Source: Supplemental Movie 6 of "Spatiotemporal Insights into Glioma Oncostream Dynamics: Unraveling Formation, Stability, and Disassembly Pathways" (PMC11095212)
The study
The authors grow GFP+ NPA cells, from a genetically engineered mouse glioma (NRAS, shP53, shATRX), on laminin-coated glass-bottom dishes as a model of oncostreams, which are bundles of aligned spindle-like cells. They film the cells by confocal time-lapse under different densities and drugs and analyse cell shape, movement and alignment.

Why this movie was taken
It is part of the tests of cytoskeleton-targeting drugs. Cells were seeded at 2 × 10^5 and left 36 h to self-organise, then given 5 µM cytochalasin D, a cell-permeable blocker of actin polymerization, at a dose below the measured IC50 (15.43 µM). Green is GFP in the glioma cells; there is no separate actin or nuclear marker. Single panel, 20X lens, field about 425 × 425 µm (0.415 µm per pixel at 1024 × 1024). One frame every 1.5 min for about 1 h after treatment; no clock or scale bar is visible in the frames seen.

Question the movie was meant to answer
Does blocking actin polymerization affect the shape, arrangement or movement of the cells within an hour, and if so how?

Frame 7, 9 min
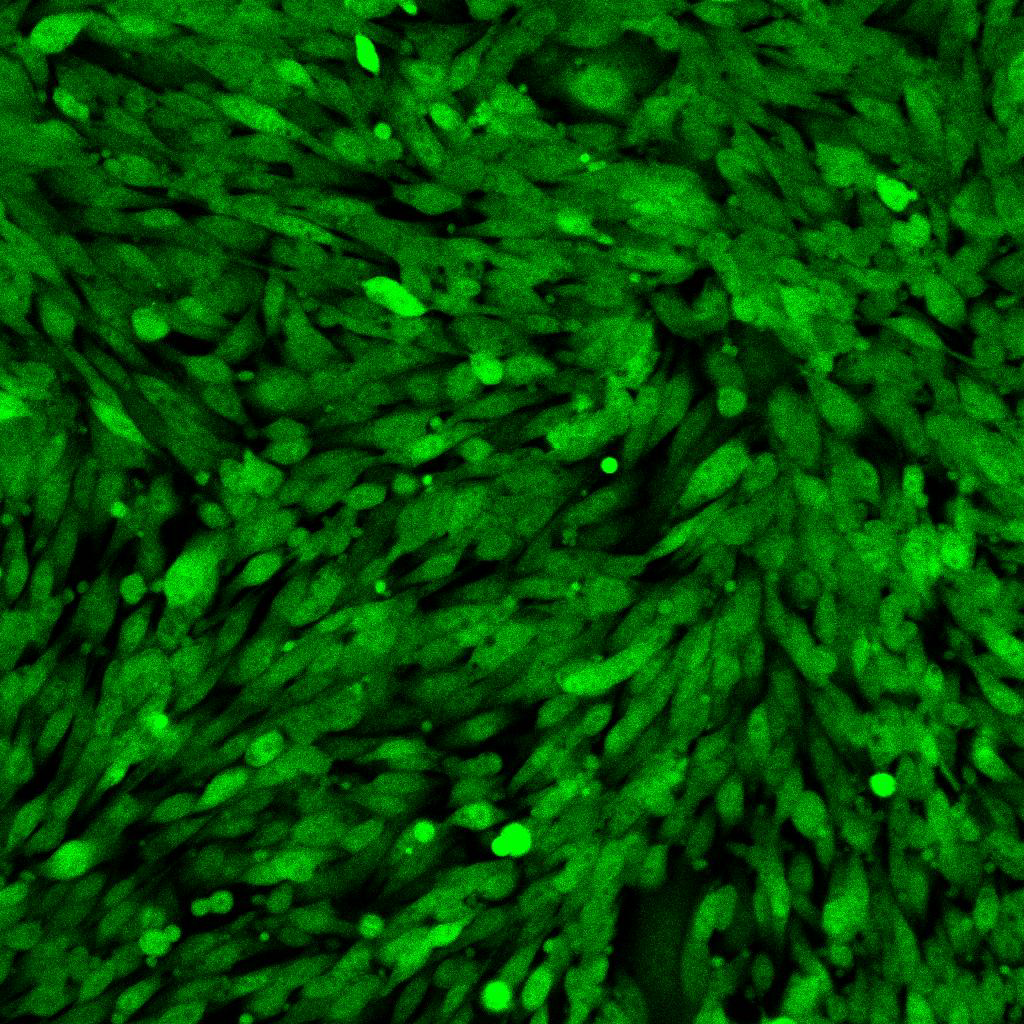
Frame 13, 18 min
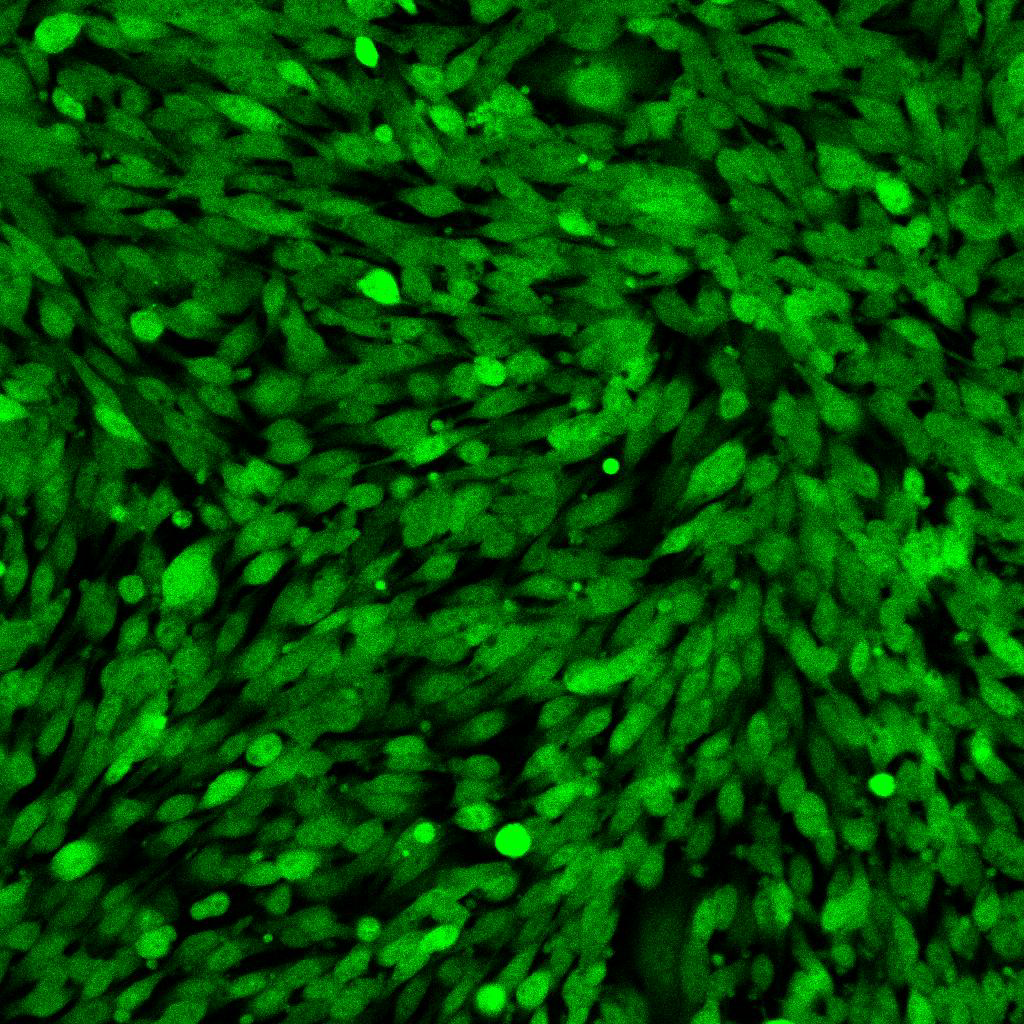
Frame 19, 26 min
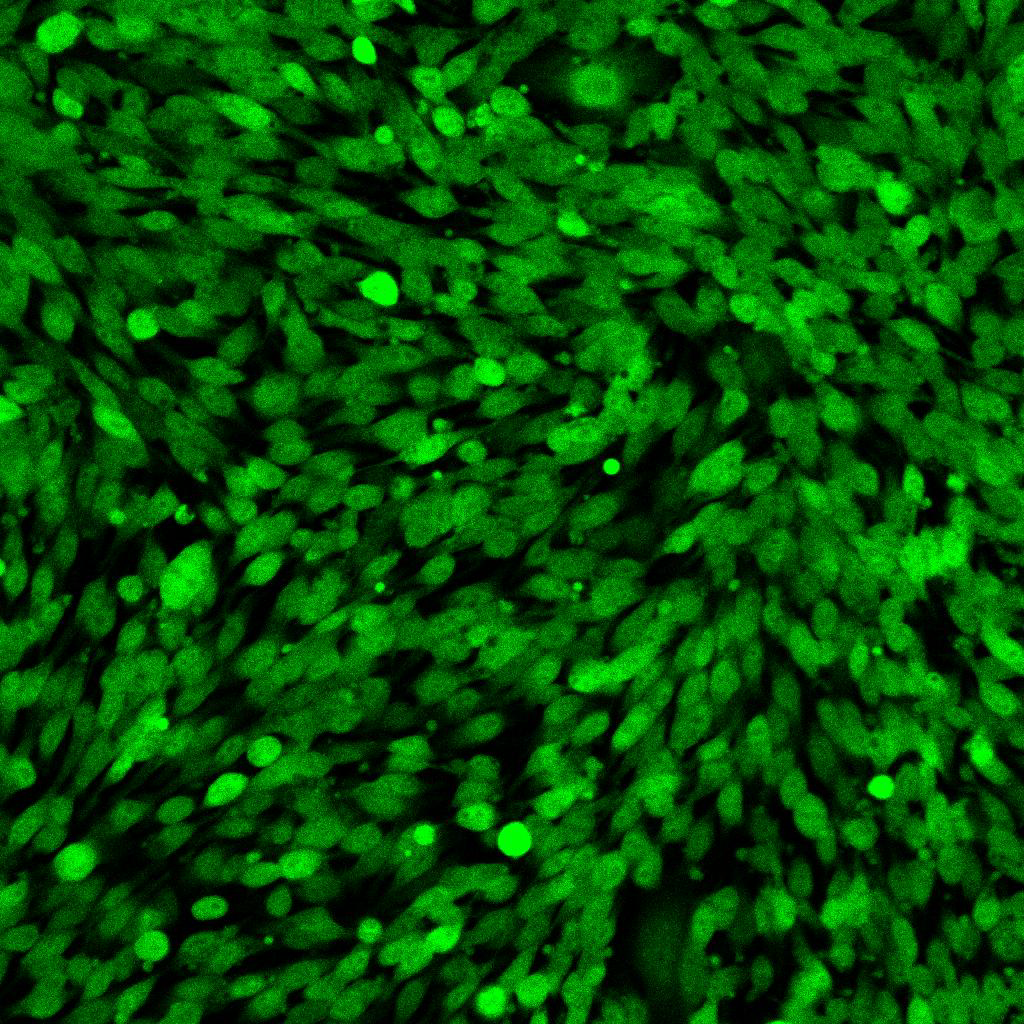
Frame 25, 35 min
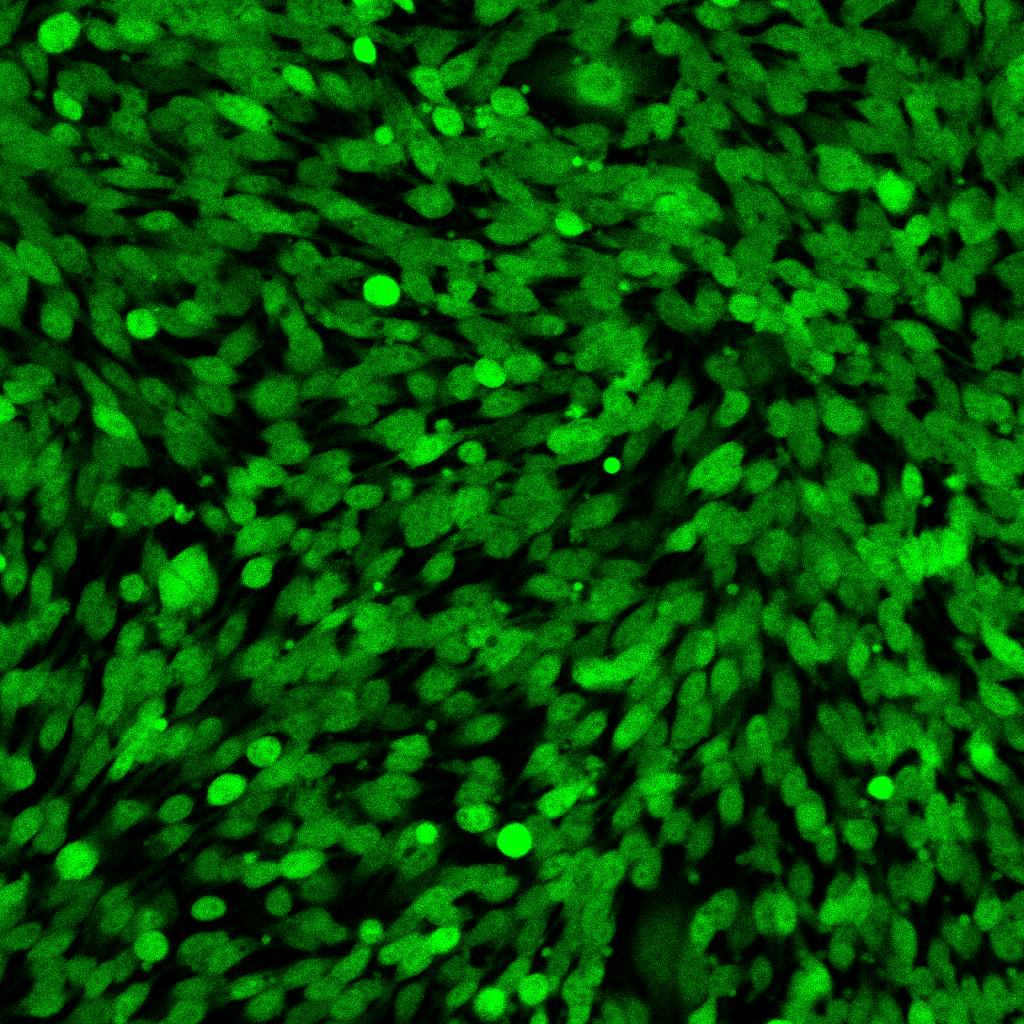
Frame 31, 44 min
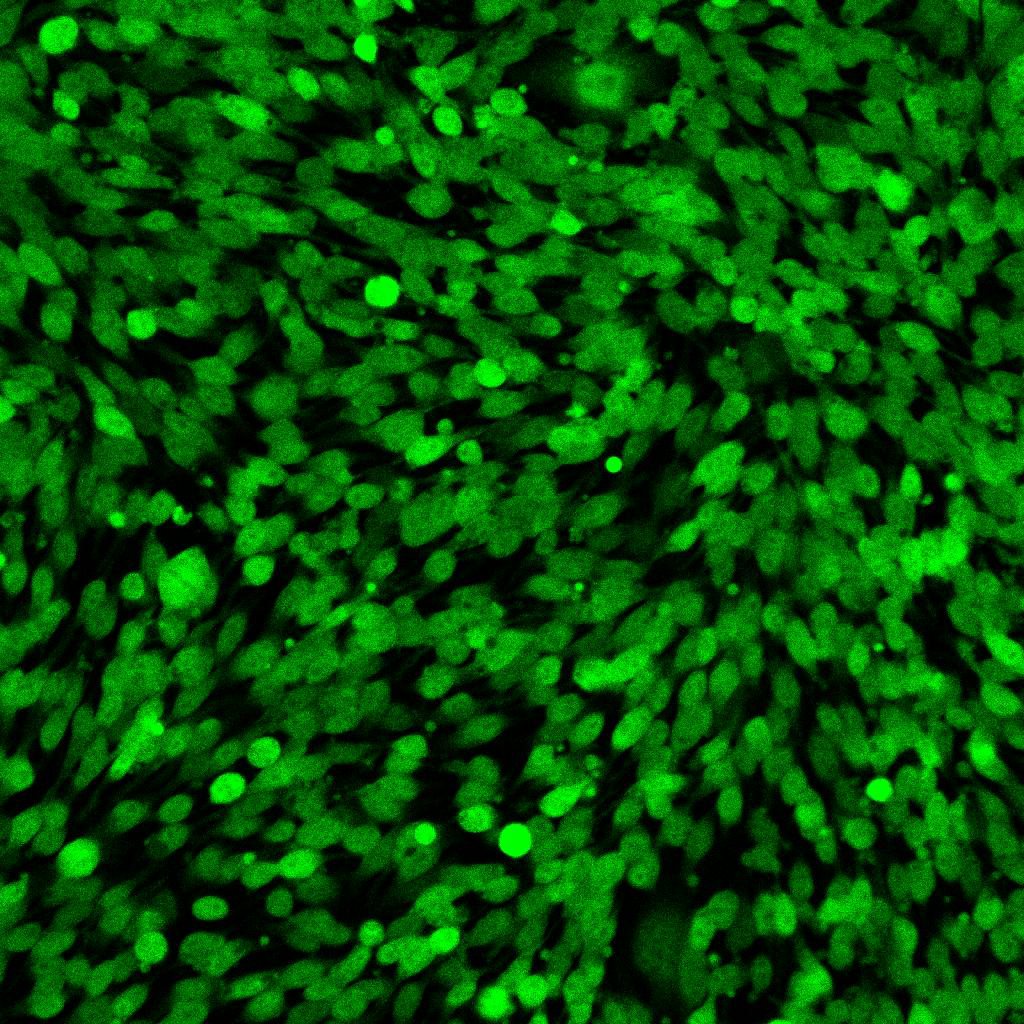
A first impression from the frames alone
Small rounded GFP-free openings precede wider angular gaps and may be holes through thin cells. Seen: small, fairly round dark spots appear or sharpen in a flat cell cluster at about 6-15 min, before much space opens there. Some later sit where angular dark gaps separate lobed cells (35-60 min), while another beside a bean-shaped cell stays compact. Known: in endothelial cells, loss of Rho-driven contractility lets transcellular holes open by a dewetting-like process. Inference: part of the sheet may open by holes nucleating within thin cytoplasm or at cell corners, not only by tips pulling back. Vacuoles and GFP-excluding organelles remain possible, and at least one spot elsewhere pre-dates the response.

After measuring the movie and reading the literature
Gaps widen from old dim spots between cells
When an actin-blocking drug makes packed glioma cells draw in, 14 of 19 small round dark spots followed from 3 minutes ended in wider gaps and 4 stayed compact, but all 19 were already dim at the first frame, and no hole punched through a single cell could be shown.

Cytochalasin D stops actin filaments from growing, and these spread spindle cells draw in. The first reader saw small round dark spots before wide gaps and asked whether part of the sheet opens by holes, through thin cells or at cell corners. The decisive test, a membrane dye with extracellular dextran and z-stacks, cannot be run: there is one plane of GFP. What can be tested is whether the spots are new and what becomes of them.

In the named cluster the spots differ. B and C are nearly round, about 4 um wide and present in the first frame; their centres stay near a third of cytoplasmic brightness. C keeps its form to the end; B fades. They look like vacuoles or other GFP-free organelles, which is inferred. A, which becomes an angular gap, is already a dim irregular patch in frame 1, deepens between frames 6 and 8 and is fully dark by frame 23.

Over the whole field the reader was more right than this pair suggests. Of 19 strictly round spots at frame 3, 14 ended in a gap, 4 stayed compact and 1 was unclear; some tracks may have entered a neighbouring gap. But all 19 were already dim in frame 1. Of 231 gaps at frame 13, only 11 lacked frame-1 dimness in their outline, against 44% by chance. Among small gaps, where the test is fairest, it was 11 of 164 against 51%, and the test flagged 38 of 40 planted holes.

Some numbers go the other way. By frame 42 gaps without prior dimness reach 37 of 246, perhaps because cells have moved. Of 250 isolated new foci, 51 had no dark pixel nearby in frame 1, and 5 of these were round and enclosed. The untreated movie, however, gives 4 such foci of 100, so they do not mark the drug. The two best candidates for through-cell holes, (724,78) and (884,591), were both dim at the start; one elongates along a seam and the other caps a cell pole.

The best reading is that spaces between cells, already faintly visible at seams and corners, widen as cells draw in, with a few bystander vacuoles. The corner half of the reader's idea fits; the through-cell half has no positive evidence. Blebbistatin gives similar gap statistics. The endothelial tunnels cited as a parallel occur in spreading, thinning cells (PMC10959525). Figure 7 and the passages read in the paper do not analyse this. The result is ordinary.

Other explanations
Transcellular (dewetting-type) holes for some openings, about 8%: for, 5 round enclosed foci of 250 without frame-1 dimness; (724,78), roundish, 6-11 um2 and ratio 0.31-0.35 at f7-f13, later 0.05 and 58 um2; (884,591), ratio 0.42 at f4 and 0.05 at f7. Against: both were dim in f1-4; the first becomes elongated along a diagonal seam, the second caps a cell pole; the untreated movie gives 4 such foci of 100, so they are not a drug signature. 
Uncovering of seams by withdrawal of an overlapping thin cell: about 30% as a contributor, overlapping with the best explanation; a single plane cannot separate it. 
Drug-induced new vacuoles, about 5%: strict spots do rise from 12 to about 20 early, but most of those followed open into gaps, and counts return to 13. 
Artefact (drift, splice, bleaching, scaling), under 3%: a check and local ratios argue against; a small focus shift could sharpen spots.

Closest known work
Nearest opened: PMC10959525 (passages): RhoA-inhibiting toxin causes transcellular tunnels in endothelial cells, favoured by cell spreading and lower height. Same: weakened actomyosin, openings in a flat layer. Differs: there the pores are through cells that spread and thin; here cells draw in and openings enlarge at already dim places. PMC11542918 (passages): actin inhibitors give giant vacuoles in suspended mammary cells but not in adherent ones; consistent with no lasting rise in round spots here. Abstract only: PMC5490010 (actomyosin cable around tunnels), PMC4355409 (cytochalasin D reduces cell size in metastatic lines), PMC13469578 (model of spontaneous holes in aligned monolayers). What is left as new: only a count of where gaps start in this one glioma movie; retraction under cytochalasin is established knowledge.

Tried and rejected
My earlier statement that most round spots are static vacuoles was wrong: only 4 of 19 stay compact, and the sentence and title were changed. First birth detector failed its planted-hole control (0 of 40) because sub-threshold specks entered its history mask; the corrected one found 40 of 40. The looser enclosed-spot fates (47 of 68 to gaps) agree in direction but the tracker jumps, so they are not relied on. Late tracks of B and D in a check were dropped for the same jump. Frame-1 dimness in a 17-px window is a weak test, since 56-64% of random sites pass against 199 of 250 foci. Large gaps contain dim pixels almost by size (0 of 67 without at f13, null 27%), hence the separate small-gap test. Planted holes were placed only in uniformly bright frame-1 areas, so this control favours the test. Literature searches on cytochalasin retraction and holes returned mostly unrelated papers.

